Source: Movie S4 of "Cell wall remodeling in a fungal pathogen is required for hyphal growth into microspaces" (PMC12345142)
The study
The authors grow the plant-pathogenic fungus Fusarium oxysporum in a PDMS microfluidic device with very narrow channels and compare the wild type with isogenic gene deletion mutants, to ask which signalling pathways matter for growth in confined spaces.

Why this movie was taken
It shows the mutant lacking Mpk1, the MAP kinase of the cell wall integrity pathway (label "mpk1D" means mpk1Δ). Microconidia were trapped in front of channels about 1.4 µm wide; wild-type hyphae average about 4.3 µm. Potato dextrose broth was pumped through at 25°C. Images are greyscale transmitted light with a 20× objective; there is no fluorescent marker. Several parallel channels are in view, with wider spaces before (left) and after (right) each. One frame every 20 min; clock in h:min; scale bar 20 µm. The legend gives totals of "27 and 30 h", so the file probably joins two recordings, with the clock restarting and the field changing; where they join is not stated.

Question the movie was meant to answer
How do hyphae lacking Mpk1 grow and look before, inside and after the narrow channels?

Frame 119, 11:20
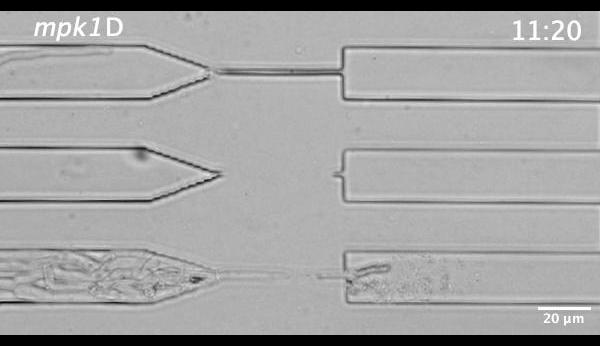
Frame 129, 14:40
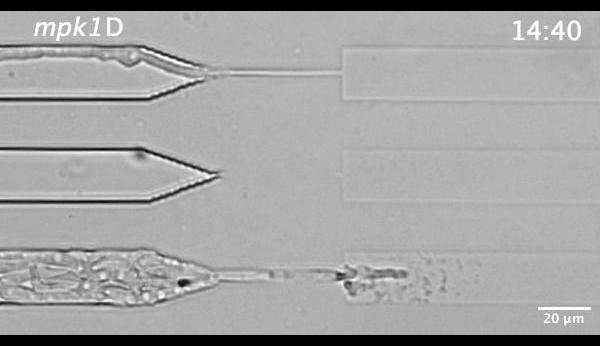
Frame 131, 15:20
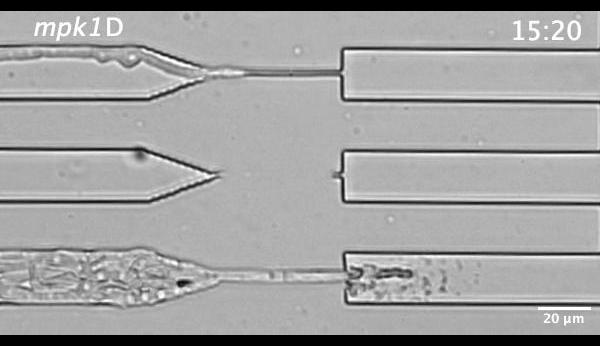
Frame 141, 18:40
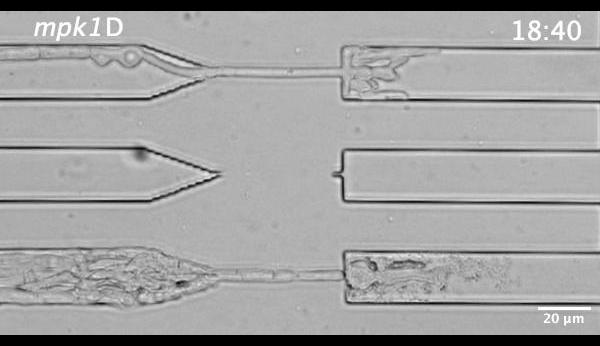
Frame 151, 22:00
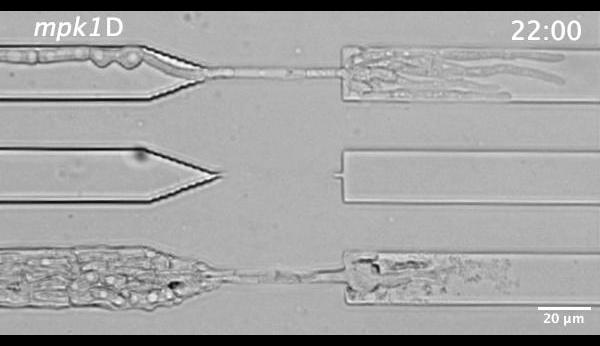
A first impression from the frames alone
The channel acts as a pressure gauge: it collapses where the hypha bursts and widens again as a new hypha arrives. Frames: the occupied lower channel is nearly 5 µm wide. At the 17:40 burst its distal part narrows to about 2 µm while the proximal part stays wide and pale. It widens again as another hypha crosses at about 20 µm/h. Inference: turgor had been holding the elastic PDMS open, so channel width reports live pressure without a label, and the boundary between collapsed and wide parts marks the septum that sealed. A wide, soft-walled mutant hypha would also experience less confinement than the nominal 1.4 µm. Limit: focus changes alter apparent width.

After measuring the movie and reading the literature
Soft channel narrows where a hypha bursts
In one clear event, when a cell-wall mutant hypha burst, the soft silicone channel around it narrowed within 20 minutes from about 5 to 2 µm up to one cross-wall, which bulged towards the dead side, and it widened again as new growth came through.

What is untested comes first. These movies contain no osmotic step, pressure calibration or stiff-channel control, so pressure is inferred, and the firm evidence is one event in one channel.

A hypha in a channel narrower than itself must push the walls apart or slim down. The silicone is soft, and the authors already attribute channel widening by wild-type hyphae to turgor. This movie holds the converse case: what happens when a hypha bursts.

In the lower channel of the second recording, one mpk1Δ hypha fills the channel at 17:20, with wall lines 4.3-4.7 µm apart along nearly its whole length. Twenty minutes later the proximal half is unchanged, but the distal half has shrunk to between about 2.7 and 1 µm. The frame is sharp, the stage has barely moved, the neighbouring occupied channel keeps its width, and wide and narrow stretches lie side by side in one image. Focus cannot explain that, and no edge remains at the former width, as loss of contrast alone would leave.

The boundary is informative. A cross-wall visible for about two hours lies where the collapse stops. After the burst a rounded cap stands about 4 µm further towards the dead side, while the next cross-wall upstream barely moves. That is how a sealed septum holding pressure on one side should look. A line at the exit, probably a younger septum, did not protect its compartment.

Over the next hour a new front advances from there at about 18 µm/h and the channel widens behind it to 3.5-3.9 µm, leaving a notch. It appears to grow inside the dead hypha, which transmitted light cannot prove.

The same channel had burst earlier, at 06:00, and went from a pale to a dark narrow look, then widened to about 4 µm behind the next hypha. This second case is weak: the width beforehand was only about 2.2-2.8 µm, the last frame could not be tracked and the optics changed too.

So return to narrow is 2 of 2 bursts, but firmly measured with a septum boundary in 1 of 2. No burst occurred in the five other movies opened, so they cannot test it.

I conclude that in this event turgor had been reversibly stretching the silicone (about 0.85). 'Pressure gauge' goes too far (about 0.15): width drifts upward over hours, and readings changed by about 1 µm with imaging alone (frames 142, 160-170).

Turgor-driven widening is known from the source and from pollen tubes and moss, and septal plugging after wounding from abstracts. I found no report of channel recoil marking the surviving septum, but it follows naturally from both.

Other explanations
1. Focus or edge effect. Against: proximal and distal stretches differ within one frame, the upper channel is unchanged and the walls stay sharp in 137-138. About 0.03 for event 2; not excluded as a contributor in event 1.
2. Optical change only, channel still wide. Against: no edges at the former width, and the proximal end rounds off into the narrow part. About 0.06.
3. The hypha retracted or was pulled out. It still needs PDMS recoil. Against: faint lines remain in the collapsed stretch and the large distal outline persists in the chamber. About 0.04.
4. Irreversible wall growth alone sets width. Fits the slow widening, not a collapse within 20 min; it probably contributes to absolute width. About 0.02 as sole cause.
5. (Separate question) Boundary not at a septum. Against: the septum at x 287 was imaged beforehand and is replaced by the cap. About 0.08. Whether Woronin-body plugging or a complete septum held cannot be seen.

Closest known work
Nearest opened: PMC12345142 (source), channel widening attributed to turgor; lacks collapse on bursting and the septum boundary in the passages read.
PMC5431147 (opened, passages): similar PDMS channels; gaps widened as pollen tubes and moss cells crossed, attributed to turgor, and tubes burst in long channels; no recoil or septum boundary in the passages read. It cites PDMS elasticity used to measure pollen-tube penetrative force.
PMC8092280 (opened, passages): fungi in 1-µm PDMS channels, turgor discussed; no recoil in the passages read.
PMC8262946 (opened, passages): commentary, N. crassa tips rupture often and lowering turgor partly helped; no recoil.
PMC7488538, PMC5158026 (abstract openings only): hyphae in PDMS of different stiffness; pollen-tube mechanics on a chip.
PMC5745230, PMC5656841 (abstracts only): Woronin bodies plug septal pores after wounding.
Left as new: one event combining channel recoil that stops at a bulging septum with re-opening by regrowth.

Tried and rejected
Focus drift, registration shift and contrast change were tested and rejected for frames 137-138 only. One script failed on an import; two kymograph sets missed the channel rows; automated wt ridge widths failed because of drift and were not used, so wt widening rests on the pictures. No burst-collapse in wt, fmk1Δ, gas1Δ or chs5Δ, but no burst was seen there either. tsc2Δ/ck1Δ, hog1Δ and the wt holography movies were not opened (limit of five). The pale narrow distal stretches in the first recording's upper channel (frames 53-66) are too low in contrast to interpret. No numerical turgor is claimed: PDMS modulus and loaded channel height are unknown.

